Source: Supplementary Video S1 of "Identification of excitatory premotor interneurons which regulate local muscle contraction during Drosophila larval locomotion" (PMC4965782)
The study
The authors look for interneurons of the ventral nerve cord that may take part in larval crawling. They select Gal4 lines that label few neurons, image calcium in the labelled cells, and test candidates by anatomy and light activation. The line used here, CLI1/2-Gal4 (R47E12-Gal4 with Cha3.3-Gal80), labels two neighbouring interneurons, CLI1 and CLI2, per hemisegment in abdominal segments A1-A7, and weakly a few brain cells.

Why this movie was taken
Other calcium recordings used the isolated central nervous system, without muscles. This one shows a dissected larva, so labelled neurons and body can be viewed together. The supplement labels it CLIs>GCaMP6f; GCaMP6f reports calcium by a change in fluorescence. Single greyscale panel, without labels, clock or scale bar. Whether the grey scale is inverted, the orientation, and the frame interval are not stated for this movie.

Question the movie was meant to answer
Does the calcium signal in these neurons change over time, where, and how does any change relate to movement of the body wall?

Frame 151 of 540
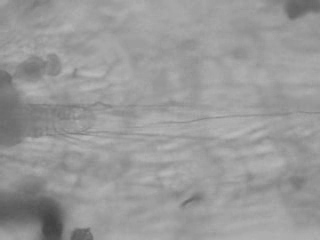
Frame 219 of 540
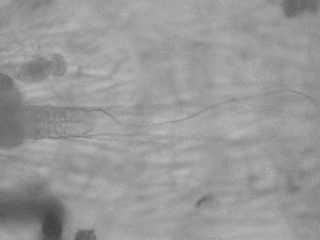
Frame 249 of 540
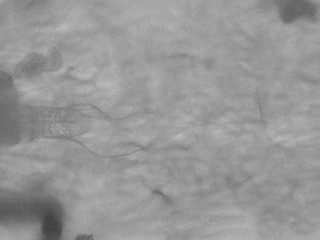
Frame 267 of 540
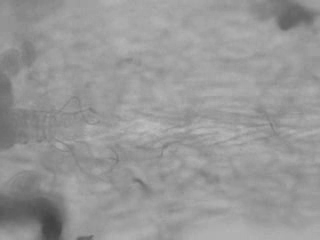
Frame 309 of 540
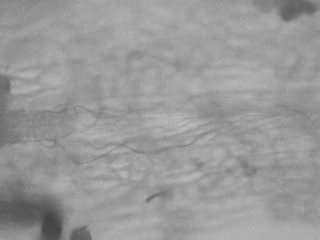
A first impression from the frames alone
Putative CLI signal lingers at the cord tip, then advances faster. Seen, but weakly: the notes place tip flecks around 145-170 and 345-360, the next pair at 228 and 407, and a more headward place at about 256 and 433. The first handover therefore takes roughly twice as long as the next in both cycles. Inference: the terminal segments may start early and hold activity until the circuit permits propagation, so initiation and propagation could be controlled separately. Established in other work: crawling includes an early tail phase before the segmental wave. Refocusing may set the apparent tip onset, and distances between the places were not measured.

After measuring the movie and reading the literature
Crawl-wave signal waits at cord tip before moving
In one fly larva making crawling waves, nerve-cell calcium on one side of the cord glows at the tail end for a long time, then crosses the next equal stretch two to four times faster in both complete waves; this fits tail-end "preparation" activity already described for crawling.

Fly larvae crawl by waves of muscle contraction that start at the tail. The movie shows CLI interneurons, thought to excite motor neurons, in a dissected larva with its muscles. The first reader thought the signal lingered at the cord tip and then moved headward faster.

It does, on the upper side of the cord, in 2 of 2 complete waves from one animal. I tracked the cord and aligned it on dark lines that do not report calcium. The reader's three places are 10 pixels apart each, so the two legs compare directly. The first takes 62 and 52 frames, the second 32 and 26; other settings give ratios of three or more. With one common time window for all positions, the first leg was longer in 92 and 98 percent of resamples. A band the reader missed lights almost with the tip; the main delay comes after it.

Several results go against a strong claim. On the lower side the pace change is weak in one wave and unmeasurable in the other. The tip appears just as the cord swings back into focus, and a nearby dark line partly follows it. Texture outside the cord fluctuates as much as one band does, so the evidence is the repeated order. In favour, the tip fades over frames 145 to 205 while that dark line changes by a tenth, and fading times show the same slowdown.

Most body-wall shortening in view begins after the tip has dimmed and runs headward with the later CLI bands. Weak early shortening at the tail edge may be contraction or passive squeeze.

The source paper says only that this movie shows the wave together with the muscle wave. Its plots cover A1 to A5, with A6 in stills. The pause is not plotted.

The kind of event is known. Liu and colleagues describe preparatory synchronous activity in A6 and A7 before forward waves. Pulver and colleagues saw synchronous posterior activity at wave start, sometimes without a wave; later work calls these posterior bursts and argues for rhythm-generating posterior segments. So separable initiation and propagation fits ideas in print, but without a perturbation it is untested here.

What is left as new is narrow: CLIs may carry the preparatory tail drive. Segment identity is inferred, CLI1 and CLI2 are mixed, the frame interval is unknown, and the other movies opened show no calcium.

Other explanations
1. Refocus or tilt (about 15% for the whole effect; likely shapes apparent onset). For: onset coincides with the cord returning to focus; a dark nerve line beside the tip correlates with the tip (r 0.66, 0.53) and inversely with x70 (r -0.67, -0.68); the lower side disagrees in part, as a sideways tilt could cause. Against: from frame 145 to 205 that line changes 15.5 -> 14.0 while the tip falls 2.84 -> -0.38; other dark features do not follow the tip consistently; offsets show the same slowdown (80->70: 48 and 45 frames; 70->60: 22 and 18), though the last offset is cut by movement.
2. Unequal distances (about 3%). Against: both legs are 10 px. Neuromeres could still be compressed near the tip.
3. Brain or sensory feedback lengthens the pause (about 10%). Compatible with the best explanation; untested.
4. Sensor saturation or slow decay at the tip (about 2%). Against: x70 and x65 fall quickly with the same sensor.

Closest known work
Nearest: PMC10409504 (opened; Liu et al. 2023). Pan-neuronal signals in A6 and A7 show preparatory synchronous activity before the fictive forward wave; longitudinal muscles of A6/A7 contract in the interwave phase. Same: tail neuromeres active together before the wave. Differs: pan-neuronal and A31c/A26f, isolated CNS; no CLI timing in the passages read. Left as new: only that CLIs may carry this activity, with muscles attached.
PMC4637366 (opened; Pulver et al. 2015): synchronous posterior motor neuron activity at wave initiation, 23% not followed by a wave. Isolated CNS, motor neurons.
PMC3616270 (opened; Gjorgjieva et al. 2013): in the model the first segment can stay active longer; cites Fox 2006 for longer posterior bursts. Its measured muscle lag is shortest at A8-A7.
PMC9018013 (opened): posterior bursts (A8-A5) without waves; strongly rhythmogenic A6-A8.

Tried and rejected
Unequal distance: rejected, legs both 10 px. Window bias: tested with common windows; upper side survives (first leg longer in 92-98%), lower side does not. Duplicate frames: none; a roughly 4-frame judder is too short to matter. Global brightness steps near 180 and 385: local contrast used; the step at 385 follows the cycle 3 tip offset at 374, but the step near 180 precedes the cycle 2 offset at 193. Fiducial slips in fast motion (about 260-335, 435-510), so those frames were mostly excluded. Off-cord texture swings are as large as single-band swings, so amplitude alone is not evidence; repeated order is. Edge strain too noisy to prove tail contraction. CLI-specific search found no tip-timing paper.

